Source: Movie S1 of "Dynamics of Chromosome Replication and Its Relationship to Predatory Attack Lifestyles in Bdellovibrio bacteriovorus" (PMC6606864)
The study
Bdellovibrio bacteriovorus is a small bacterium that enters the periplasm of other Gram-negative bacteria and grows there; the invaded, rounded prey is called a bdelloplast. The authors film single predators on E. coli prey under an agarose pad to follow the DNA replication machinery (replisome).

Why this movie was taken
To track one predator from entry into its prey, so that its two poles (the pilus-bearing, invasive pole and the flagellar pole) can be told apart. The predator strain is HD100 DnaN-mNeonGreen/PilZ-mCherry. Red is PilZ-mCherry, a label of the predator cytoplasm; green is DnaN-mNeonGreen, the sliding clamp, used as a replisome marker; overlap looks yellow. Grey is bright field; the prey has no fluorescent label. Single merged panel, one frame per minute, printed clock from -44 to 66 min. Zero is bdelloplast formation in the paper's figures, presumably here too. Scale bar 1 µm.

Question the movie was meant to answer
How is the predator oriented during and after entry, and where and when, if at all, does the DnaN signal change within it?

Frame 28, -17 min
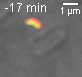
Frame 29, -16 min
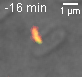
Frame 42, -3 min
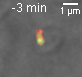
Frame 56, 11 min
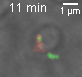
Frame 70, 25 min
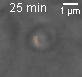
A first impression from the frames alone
DnaN bias switches to the trailing half after entry, against the usual channel offset and opposite to the later replisome site. Seen: before entry DnaN often extends past PilZ on the invasive-pole side (for example frames 29, 38, 41). The same displacement direction in the field recurs in frames 10, 13, 16 and 21, when the cell was oriented differently, so much of that early bias may be channel misregistration. From about 2-3 to 16 min (frames 48, 51, 54, 57) DnaN instead concentrates in the trailing half, while the invasive half is PilZ-rich. A fixed offset of the earlier sign would push DnaN the other way, so the post-entry asymmetry is harder to dismiss. Inference: free clamp may be excluded from the invasive half by a displaced or compacted nucleoid, or PilZ may be redistributed, before the replisome later forms at what is probably the opposite, invasive end. Tilt within the prey remains possible.

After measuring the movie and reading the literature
DNA clamp briefly favours predator's rear after entry
In the one bacterial predator filmed at one-minute steps, the faint DNA-clamp signal was displayed brighter in the rear half of the cell for about a quarter of an hour after it entered its prey, opposite to where DNA copying later began, but a biological change cannot be separated from cell tilt and display clipping.

What is missing comes first: this is one cell, in a merged, contrast-clipped movie, with no DNA label, no registration control and no z-stack. The other three movies hide diffuse DnaN, so the finding cannot be repeated here.

A Bdellovibrio enters its prey pilus-end first, and the replication focus later appears at that end (56-59 min). The first reader noticed that, in between, the dispersed DnaN signal sits in the other half of the cell. That is in the pixels. While the predator was attached, DnaN lay about 1.3 px to the invasive side of PilZ, probably mostly a channel offset. From 3 to 16 min it lay 1.8 px (0.12 µm) to the trailing side, in 10 of 13 usable frames, with three near zero; afterwards the sign varied as the signal faded.

Is it optics? A 2 px shift of green cancels the average, red and green are exposed at different moments (frame 56), and the PilZ ends wander by 2-3 px. But DnaN is more skewed than PilZ even along its own length: log2 differences of 0.70 (7/8 frames) and 1.07 (5/5), against -0.12 before entry. One shared distribution with noise and coarse display steps does not give this. That measure is also 0.31 just at entry and 0.43 ± 0.39 at 18-26 min, so onset and end are not sharp. Tilt is the strongest rival. PilZ also leans to the trailing half at 3-10 min and both channels dim on entry. A shared-tilt model with free thresholds fell short of the observed pair, clearly so at 12-16 min, yet its best fits were at the steepest gradient tried, so tilt is weakened and not excluded.

The interpretation, clamp excluded from the invasive half by a displaced nucleoid, is untested; PilZ could equally be what moves. The nearest opened paper, PMC10547168, shows partial nucleoid exclusion of free protein in attack-phase cells, without DnaN or a change on entry. PMC11318664 describes a chromosome that stays compact and polarised after invasion.

The source paper calls DnaN dispersed; Fig. S3, apparently this cell, jumps from 0 to 58 min; green panels of three other cells at 0 min show no obvious bias. Five searches found no report, but Kaljević 2021 could not be read.

Verdict: a confirmed, small, transient asymmetry of the displayed signal in one cell; its cause cannot be told. Registered raw z-stacks of many predators aligned at entry, with a nucleoid dye and a free fluorescent protein, would settle it.

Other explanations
1) Tilt or defocus plus different display thresholds, about 35%. For: displayed signal falls by about half on entry; PilZ also leans to the trailing half at 3-10 min; model fits improve with gradient up to the edge of the range. Against: flat PilZ with strongly skewed DnaN at 12-16 min was not reproduced, though the model is simple and the real thresholds are unknown. 2) Misregistration or movement between sequential exposures, about 20%. For: a 2 px shift nulls the mean; a passing predator is at different places in red and green in frame 56; the ends of the PilZ signal are not fixed, range 3.4 and 2.1 px (SD 0.8 and 0.7). Against: the earlier offset had the other sign; the shift needed jumps between 0 and 4 px in successive minutes; own-length skew remains. 3) Noise or quantisation alone, about 5%: the simulated null is too small, under an assumed noise model. 4) A passing second predator or bleed-through, about 5%: passers-by are seen only in frames 55-56. An early replisome at the flagellar end is not supported: the signal is a broad gradient that fades, unlike the compact focus at 57-59 min.

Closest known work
Nearest, PMC10547168 (opened): a ParB-msfGFP reporter in attack-phase B. bacteriovorus shows 'the partial nucleoid exclusion pattern of freely diffusing cytosolic proteins'. Same: uneven spread of unbound protein in this predator. Differs: attack phase, not DnaN, no change after entry, no stated pole preference. What would be left as new is only a transient trailing-half bias of unloaded DnaN after entry, seen here in one cell. PMC11318664 (opened): chromosome still compact after invasion, oriC near the invasive and ter near the flagellar pole. PMC10294633 (opened): first DnaN focus at the invasive pole; no pre-replication bias in the passages read. PMC11025332 and PMC6985089 (opened): nothing on this in the passages found. Five searches in all found no such report. Kaljević et al. 2021 was not found by the search and not read; it is the likeliest place for a related observation.

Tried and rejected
Rigid shift: 2 px nulls the mean, but own-length skew remains and the needed shift jumps. Noise and quantisation null: too small. Shared tilt with free thresholds: did not reach the observed pair of values, but best fits were at the edge of the range, so it is weakened and not rejected. Prey drift: at most 0.6 px in frames 47-61. Movies S2-S4: diffuse green clipped. Later alternation of the faint DnaN signal (26-32 min invasive, 34-46 min slightly trailing) was not pursued: very few lit pixels. It does argue that apparent polarity can wander when the signal is dim.

